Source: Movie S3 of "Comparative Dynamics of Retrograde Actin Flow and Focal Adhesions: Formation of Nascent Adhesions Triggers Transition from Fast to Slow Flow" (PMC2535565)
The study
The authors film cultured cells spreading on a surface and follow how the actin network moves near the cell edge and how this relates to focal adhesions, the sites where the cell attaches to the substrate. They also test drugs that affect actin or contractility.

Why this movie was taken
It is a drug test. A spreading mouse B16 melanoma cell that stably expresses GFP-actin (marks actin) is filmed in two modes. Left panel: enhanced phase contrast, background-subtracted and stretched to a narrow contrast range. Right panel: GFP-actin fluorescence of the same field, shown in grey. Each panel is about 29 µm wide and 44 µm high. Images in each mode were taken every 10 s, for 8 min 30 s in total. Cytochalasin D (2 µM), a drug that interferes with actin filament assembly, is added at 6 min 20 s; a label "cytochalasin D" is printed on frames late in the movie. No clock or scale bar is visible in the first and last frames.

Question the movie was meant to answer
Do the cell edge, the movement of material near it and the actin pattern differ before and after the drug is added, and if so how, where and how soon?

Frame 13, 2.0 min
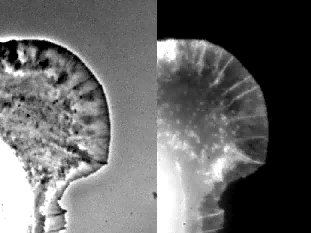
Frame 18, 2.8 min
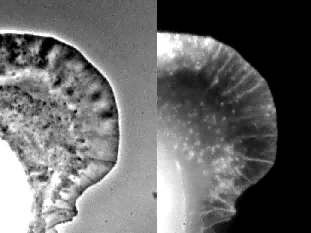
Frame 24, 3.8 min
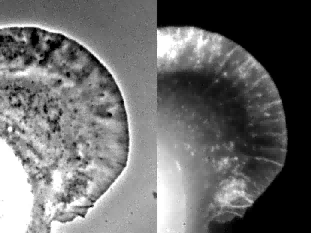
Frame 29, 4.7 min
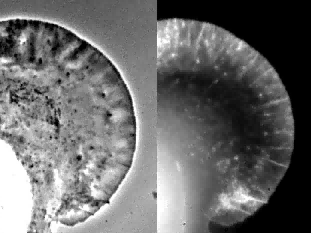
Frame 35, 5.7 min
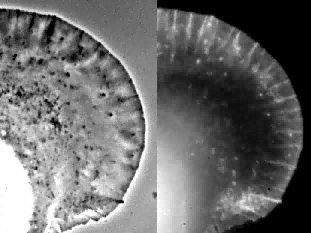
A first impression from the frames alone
A bright knot at a microspike's root stays fixed while the shaft in front of it disappears. Seen: at 2.3-2.8 min the inner end of one long microspike carries a bright GFP-actin knot. From about 3.0 to 4.7 min the knot stays at nearly the same place, with a faint thin tail pointing inward, while the shaft between it and the advancing edge is lost. A second case appears near the top: at 4.3-4.5 min a bright radial bundle ends inward at a compact spot, and a spot at that place is still there at 8.5 min. The notes describe fixed spots but not this origin. Known: filopodial and microspike bases can seed adhesions in other cells. Inference: a bundle root may become an anchor or small adhesion that outlives its bundle, so microspikes may help place where the flowing network is later held.

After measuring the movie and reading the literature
One spike leaves a fixed knot; neighbours don't
In one spreading melanoma cell, a bright actin knot at the inner end of one spike stopped moving and stayed put for about three minutes while the spike in front of it faded, but three neighbouring spikes left nothing behind and other lasting spots did not favour spikes.

The tests that would decide the cause were not possible: no adhesion protein was imaged in this cell, and the knot faded before cytochalasin was added. What can be checked is the event itself and how often it happens.

One event is real. A bright GFP-actin knot at a spike's inner end came to rest at about f13-14 and stayed within roughly a pixel until f31, while the edge went from 6.0 to 9.8 um away. It stood at the 97th-100th percentile of depth-matched background, and a phase-dark spot persisted at the same place. Before that the bright point tracked inward at about 2.1 um/min, though on a continuous shaft this is less certain. After arrest the shaft in front swung about 3 pixels sideways while the knot moved 0.4, then faded; a similar swing had already happened before arrest. This fits a bundle held at one point, but a bent bundle carried by the flow could partly imitate it.

The wider idea counts against itself. None of three neighbouring spikes left a fixed spot. Of ten long-lived spots born near the edge, one, this knot, scored as spike-associated (median percentile 0.40, p 0.85). The reader's second example is already discrete at f19-23, before its bundle arrives at f27-28, although an earlier bundle crossed the place. Ten spots and four spikes in one cell could miss a weak tendency.

The likeliest explanation is that this bundle was caught at a small substrate-linked site. Its residual motion is below this cell's reported lamellar flow and within or below reported adhesion sliding. In S6, a different cell type, paxillin appears at f5 and a dark radial streak in front of it at f7, and Fig. 2B,C shows the same kind of build-up. That favours the site catching the material over the bundle making the site. But fixed actin spots with no spike are just as stationary, so stillness does not prove adhesion. A passive, more crosslinked remnant is the main rival; crosslinkers do concentrate at the inner ends of B16F1 filopodia.

The source paper reports the general mechanism, not this event. The nearest other paper I opened shows filopodial adhesions being integrated into the lamella (PMC4167701). The most relevant title, PMC2290848, could not be opened. What is left as new is one actin-only example; it would need paxillin or vinculin and many spikes to mean more.

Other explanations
(1) The bundle root itself seeds an adhesion that outlives it (first reader), about 12%. For: arrest and brightening coincide at f11-14. Against: 0 of 3 neighbouring spikes left a spot, 1 of 10 lasting spots was spike-associated, second case has the wrong order.
(2) Passive remnant: the more crosslinked inner end enters slow lamella and dissolves last, no adhesion, about 25%. For: alpha-actinin and coronin are enriched at the inner end of B16F1 filopodia (PMC2910478); the bend could be a carried shape. Against: moves less than the reported lamellar flow; three neighbours left no such remnant.
(3) Chance overlap with one of the cell's fixed actin puncta, about 7%. For: such puncta are common, arise without spikes (224,74; 261,94) and are as stationary. Against: the knot grew out of the bright spike, apparently arriving with it.
(4) Drift, focus, bleaching, tracking or compression artefact, under 2%.

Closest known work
Nearest opened: PMC2535565 (source): same cell and the general adhesion-stops-flow mechanism; it does not describe an actin knot left at a microspike's inner end.
PMC4167701 (Hu 2014; opened, passages): integrin shaft adhesions of filopodia are overrun by the lamellipodium and can be integrated into the lamella; filopodial adhesion sites often direct later adhesions. Differs: projecting REF52 filopodia with an integrin marker.
PMC2910478 (2010; opened, passages): B16F1 stationary filopodia carry talin, paxillin and vinculin; lateral ones do not, move sideways and vanish in the transition zone. Differs: no fixed root knot in the passages read.
PMC2290848 (Nemethova 2008) and PMC1635363 (Partridge 2006): not opened, unavailable; by title, filopodia contribute to lamellar bundles and to mature adhesions. The first may show this very event.
PMC5651867 (abstract only): opposite order, filopodia starting from nascent adhesion sites.
Left as new: only one actin-only example in an embedded B16 microspike.

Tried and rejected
My first draft said the shaft swung 6-7 px while the knot held still; rechecking a check shows that is the f9-f19 total and only about 3 px came after arrest. Corrected. In a check the box for the knot's own spike picked up the separate spot (225,74), so it shows the method can find a fixed spot but is not a measure of the knot; the 'top bundle' line was misplaced and is not used. A check failed and was rewritten as; its 129 unfiltered tracks mix vesicles, bundle pieces and clutter and were not used for statistics. The 'shaft contrast' in a check is contaminated by (224,74) from f20 and was dropped. S8 paxillin/actin overlap (22-40 of 29-47 actin spots near paxillin, null 0.12-0.18) was not used: bleed-through not excluded, different cell type. The a check time course stopped on an error and was replaced by a check.

